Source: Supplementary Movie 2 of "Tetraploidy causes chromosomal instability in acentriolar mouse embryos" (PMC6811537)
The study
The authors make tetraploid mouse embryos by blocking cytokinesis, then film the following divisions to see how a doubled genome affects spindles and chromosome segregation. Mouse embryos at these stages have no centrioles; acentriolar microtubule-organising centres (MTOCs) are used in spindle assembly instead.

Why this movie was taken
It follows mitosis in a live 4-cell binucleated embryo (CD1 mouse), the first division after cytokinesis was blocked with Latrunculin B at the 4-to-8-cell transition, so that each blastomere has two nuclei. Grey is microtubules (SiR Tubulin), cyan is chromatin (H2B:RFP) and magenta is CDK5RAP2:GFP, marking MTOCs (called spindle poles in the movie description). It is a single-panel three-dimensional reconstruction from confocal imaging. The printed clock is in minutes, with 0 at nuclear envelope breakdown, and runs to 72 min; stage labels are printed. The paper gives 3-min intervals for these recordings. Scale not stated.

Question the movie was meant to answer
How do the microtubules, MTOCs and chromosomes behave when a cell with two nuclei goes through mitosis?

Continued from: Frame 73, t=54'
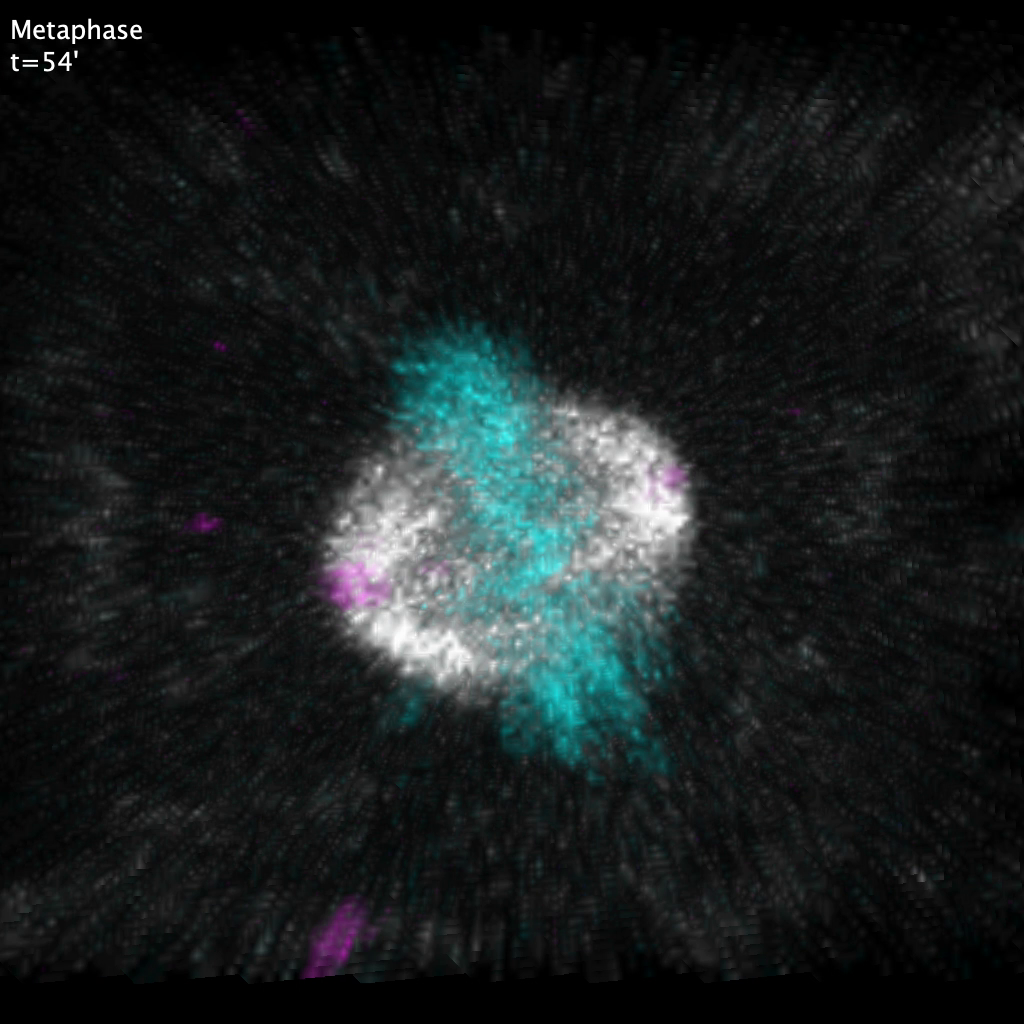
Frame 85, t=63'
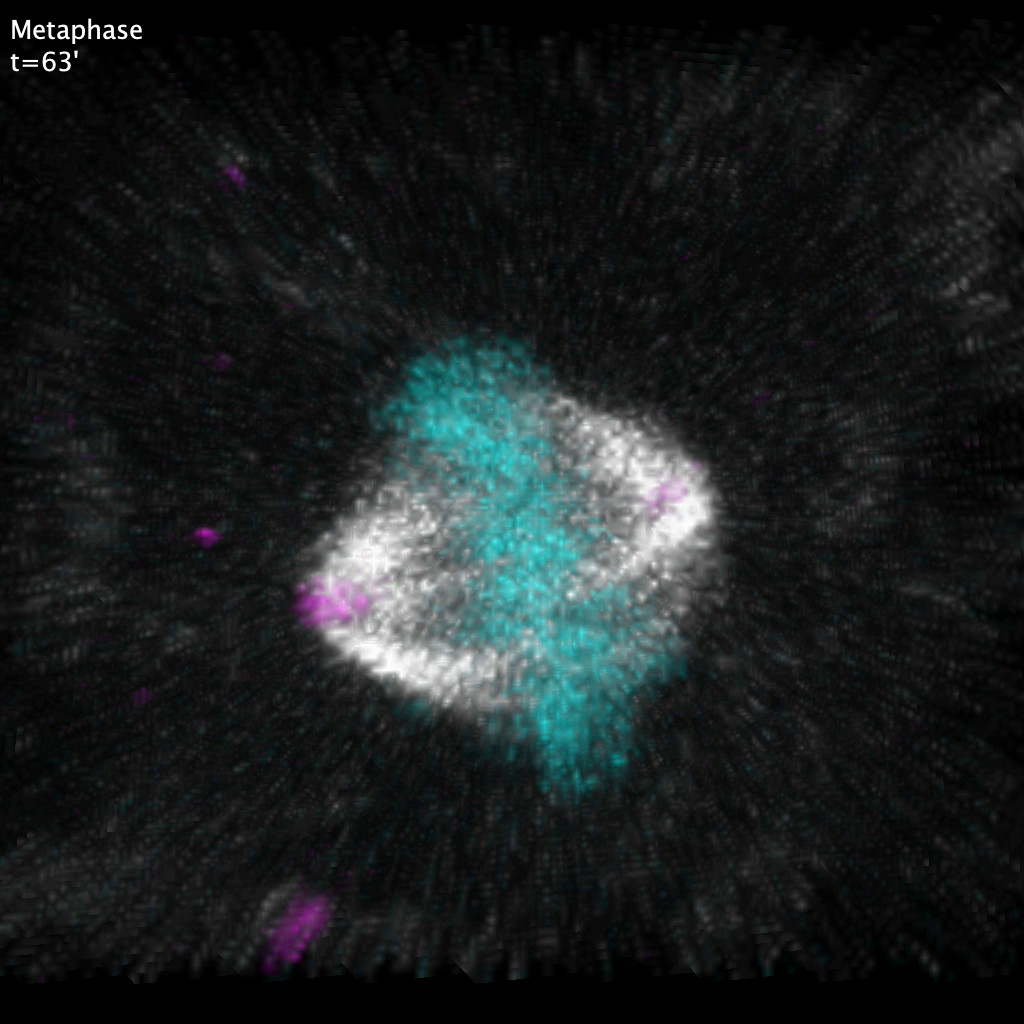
The tetraploid cell still holds one metaphase plate, but its spindle has stopped shortening and begun to lengthen and reshape. The main MTOCs are closest at 57 min, then separate slightly by 60 min and by about another 9% by 63 min, while the blunt barrel tapers toward both ends. The microtubule array lengthens over the same two intervals, by about 13% in all. Motors may be focusing microtubule ends while antiparallel sliding or reduced depolymerisation lengthens the spindle, although a tilt could contribute.

At the stronger pole, tubulin flanks now converge on the CDK5RAP2 cluster at the tip, so the MTOC and the microtubule focus coincide better than before. The inner CDK5RAP2 focus has closed on this cluster by 57 min and is no longer separate by 60 min, so it has probably joined it, consistent with poleward transport.

The off-plate chromatin patch is still present at 57 min, as far from the plate as before, and fades to a faint trace at 60–63 min without visibly approaching the plate. It may have passed behind the spindle in this view, so congression is not shown and an unaligned chromosome at anaphase onset remains possible. The plate remains broad and uneven, with no gap between sister sets, so anaphase is not visible.

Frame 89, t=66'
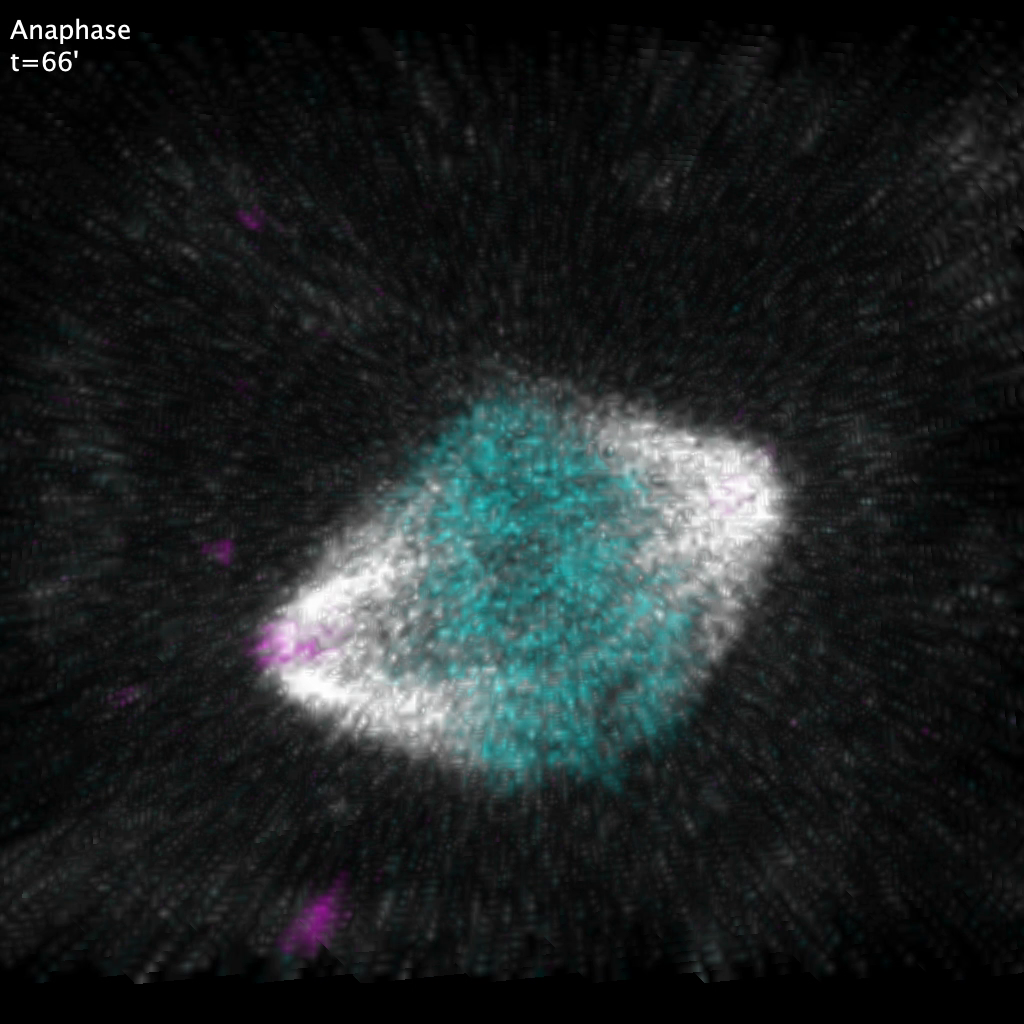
The tetraploid cell has entered anaphase as one bipolar division, now pulling the combined chromosomes toward two poles rather than three or four. Within one 3-min interval the chromatin roughly doubles its extent along the spindle axis, and its flanks draw in. Its middle dims and two ill-defined bands begin to emerge, as expected if APC/C activation has let separase cut cohesin and kinetochore fibres are pulling sisters apart. No clean gap separates the sets yet, so lagging chromosomes cannot be judged.

The main MTOCs move about a third farther apart, far more than at 63 min, which supports that earlier reshaping as the onset of elongation. The distance from each pole to the nearest chromatin changes little, so spindle elongation (anaphase B), probably antiparallel sliding or cortical pulling, may account for much of the early separation. Tubulin tapers to sharper ends at both MTOCs, despite their unequal CDK5RAP2, so pole function does not appear to scale simply with that signal.

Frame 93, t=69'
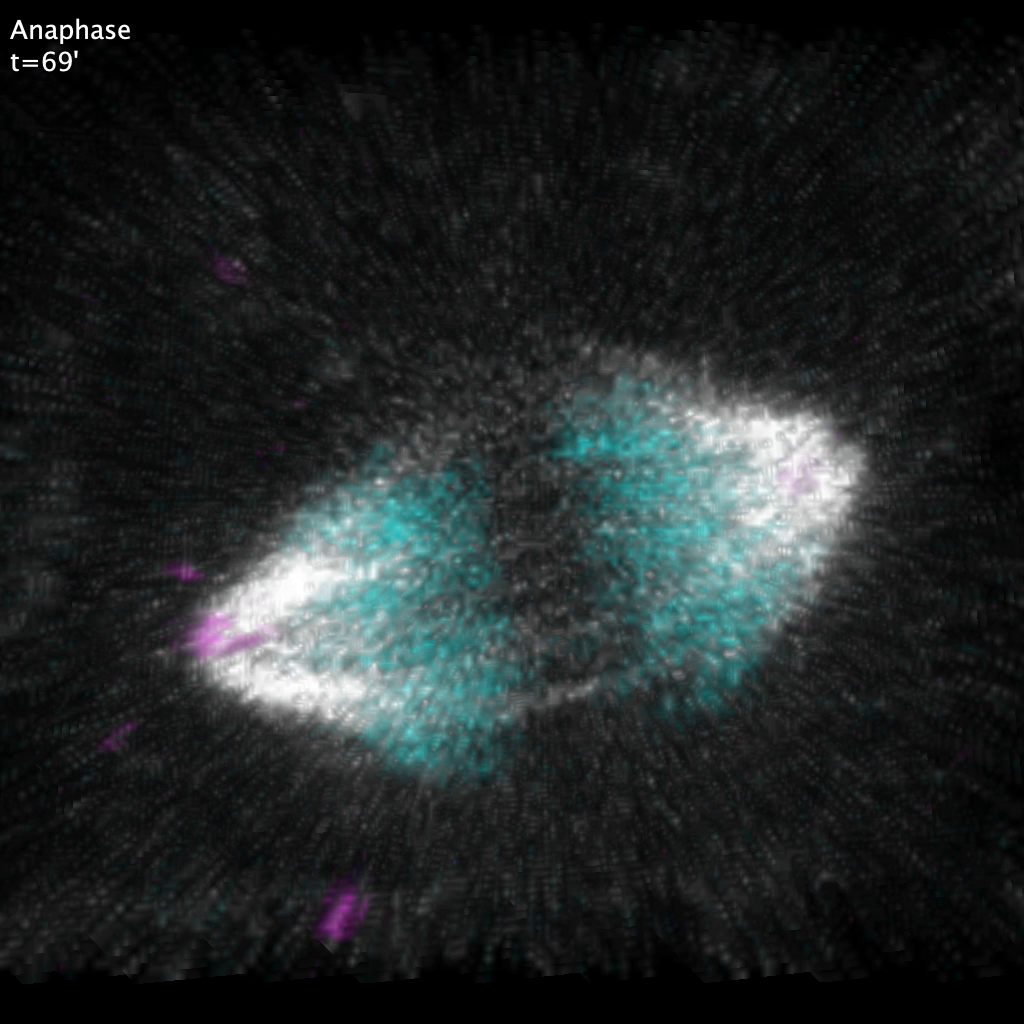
The tetraploid cell has split its combined chromosomes into two sets, so the genomes of both original nuclei are leaving through a single bipolar anaphase. H2B now forms two broad masses of nearly equal area and signal, with a gap nearly free of chromatin between them. Each should hold about a tetraploid complement, though chromosomes cannot be counted and equal signal would not reveal the loss or gain of one. No thick bridge spans the gap, but the inner edges are ragged and one faint H2B wisp, a fraction of a percent of the signal, lies across it; this is probably a trailing arm, though a thin laggard would look the same.

The main MTOCs move nearly another 30% apart, while the pole-to-chromatin distance shortens only slightly, so spindle elongation (anaphase B) still dominates. Tubulin is dense between each pole and its chromosomes but sparse in the gap, except for a thin bundle along one flank. The antiparallel midzone is therefore just emerging or weakly built; sliding by kinesins such as kinesin-5 could drive elongation, perhaps helped by cortical dynein. No furrow can be judged without a membrane marker.

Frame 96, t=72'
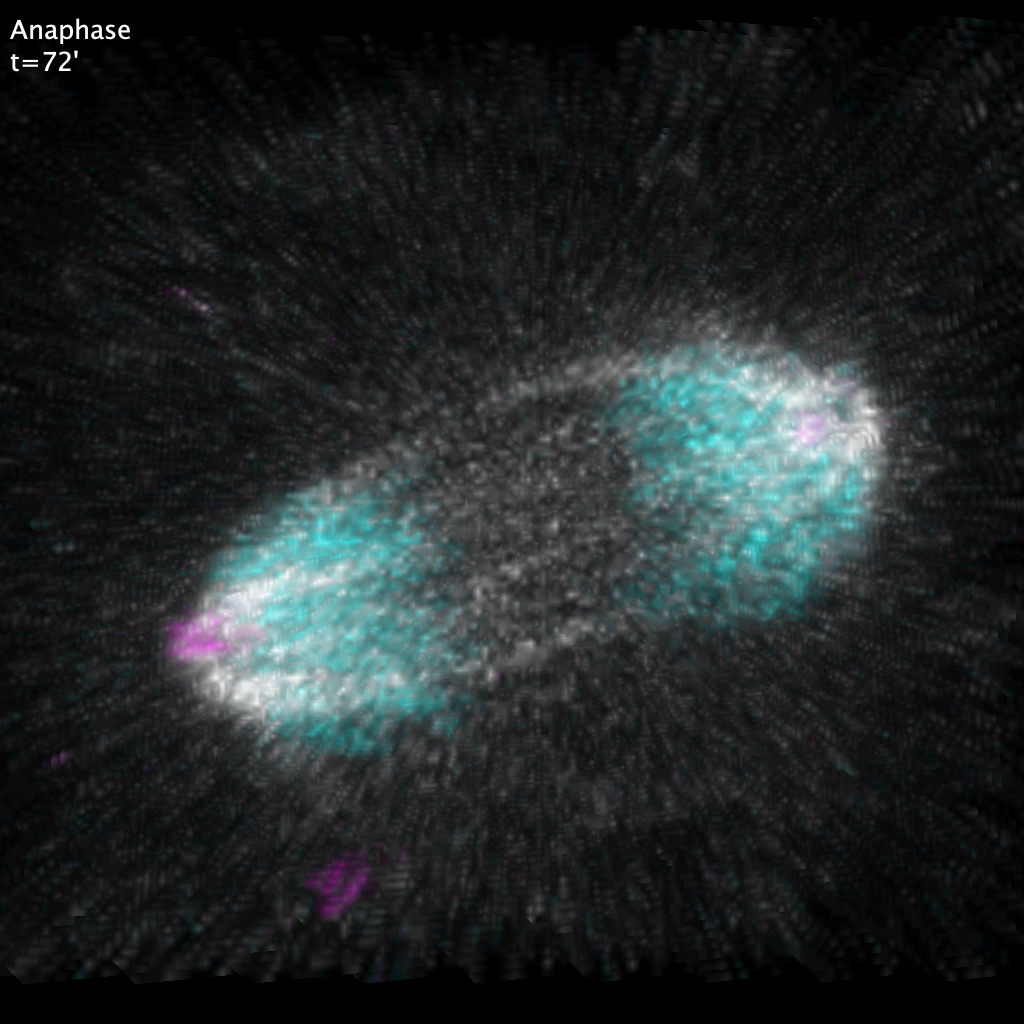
The tetraploid cell now moves its two chromosome sets close to the poles, so the balance shifts from spindle elongation to chromosome-to-pole movement (anaphase A). The main MTOCs separate by only about another 8%, while the distance between the chromatin masses grows by well over half. Tubulin between each pole and its chromosomes shrinks and dims, as expected if kinetochore fibres depolymerise while staying attached. At the weaker-CDK5RAP2 pole, chromatin now spreads beside the MTOC.

The widened gap gains diffuse tubulin, with thin bundles along both flanks, so a midzone is building; in other cells PRC1 and kinesin-4 stabilise such overlaps, and the midzone helps position cleavage. The faint H2B wisp that crossed the gap is gone, so it was probably a trailing arm, and no chromatin bridge or laggard is visible at this resolution.

By the movie's end, two arrays built around separate nuclei have become one bipolar division with two chromosome masses, each probably about to form a single tetraploid nucleus. Nuclear reformation and cytokinesis are not shown, and exact chromosome numbers remain unknown.

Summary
The binucleated mouse blastomere, which lacks centrioles, turns two chromosome sets into one bipolar division. At envelope breakdown (0') its nuclei are separate, with one main CDK5RAP2 cluster, unequal in strength, on the outer side of each. By 6' each set builds its own microtubule array, probably through nucleation at MTOCs and around chromosomes, while poles and chromosome sets draw closer. CDK5RAP2 clusters out in the cytoplasm gather no obvious tubulin. The arrays' inner ends touch by 12', form a dense bridge by 18' and lose their identity by 27', probably as motors and crosslinkers re-sort microtubules toward the two outer poles. Chromosomes follow: they share one belt by 33–36' and a more continuous plate by 54', apart from a small off-plate patch still traceable at 63'. Meanwhile the spindle shortens into a broad barrel until about 57', then lengthens and tapers by 63'. Anaphase starts between 63' and 66', presumably when cohesin is cut. The spindle first elongates, then chromosomes approach the poles. By 72' two chromatin masses are well separated, each presumably about tetraploid. Cytokinesis and nuclear reformation are not shown.

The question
In this cell, the two nuclei first organise separate microtubule arrays (6–12'), which fuse end to end (12–27') before their chromosomes gather on one plate (33–63'). The main outer MTOCs become the two poles, while the inner ends, poor in CDK5RAP2, merge. The combined chromosomes then segregate in one bipolar anaphase (66–72'), with no multipolar stage and, by 72', no visible bridge or laggard. In mouse zygotes, by contrast, the two spindles are reported to align side by side and keep the parental genomes apart (PMC8563290). The movie answers the question clearly for overall behaviour, but only partly for mechanism and fidelity: motors, attachments and chromosome numbers are not visible, and one H2B label cannot show whether the two sets intermix. In the study's diploid 8-cell movie anaphase is under way at 42', against 66' here, so fusing and aligning two sets may cost time, although one cell of each cannot establish that or show how often fusion succeeds.

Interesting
1. Inner ends fuse without a matching rise in CDK5RAP2 (12–27'), and a small focus left in the spindle middle at 30' travels to the stronger pole by about 57–60'. Leftover MTOC material may thus be sorted to an existing pole instead of making a third. Scarcity at the inner ends may ease merging but is not required: in the study's perpendicular-fusion cell, four clear MTOC clusters also end up within one spindle. Tethering MTOC material to inner ends, or inhibiting kinesin-5 or dynein after the arrays form, would test this.

2. The poles carry unequal CDK5RAP2 throughout, yet the chromatin masses are nearly equal at 69'. Pole function may not scale with this protein, with chromosome-driven assembly compensating. The diploid cell's poles are also unequal, so this need not come from tetraploidy. I am confident of the unequal signal, though depth could exaggerate it, and moderately confident of the interpretation. Ablating one MTOC cluster and measuring spindle symmetry and segregation would test it.

3. Spindle elongation supplies nearly all of the chromosome separation up to 69', with clear poleward movement only by 72'. In the diploid cell, elongation accounts for only about half of the first visible separation, so genome doubling or the squat starting spindle may shift the order. My confidence is moderate, given 3-min sampling and one cell of each. Faster three-dimensional tracking of kinetochores and poles in diploid and tetraploid cells would test this.

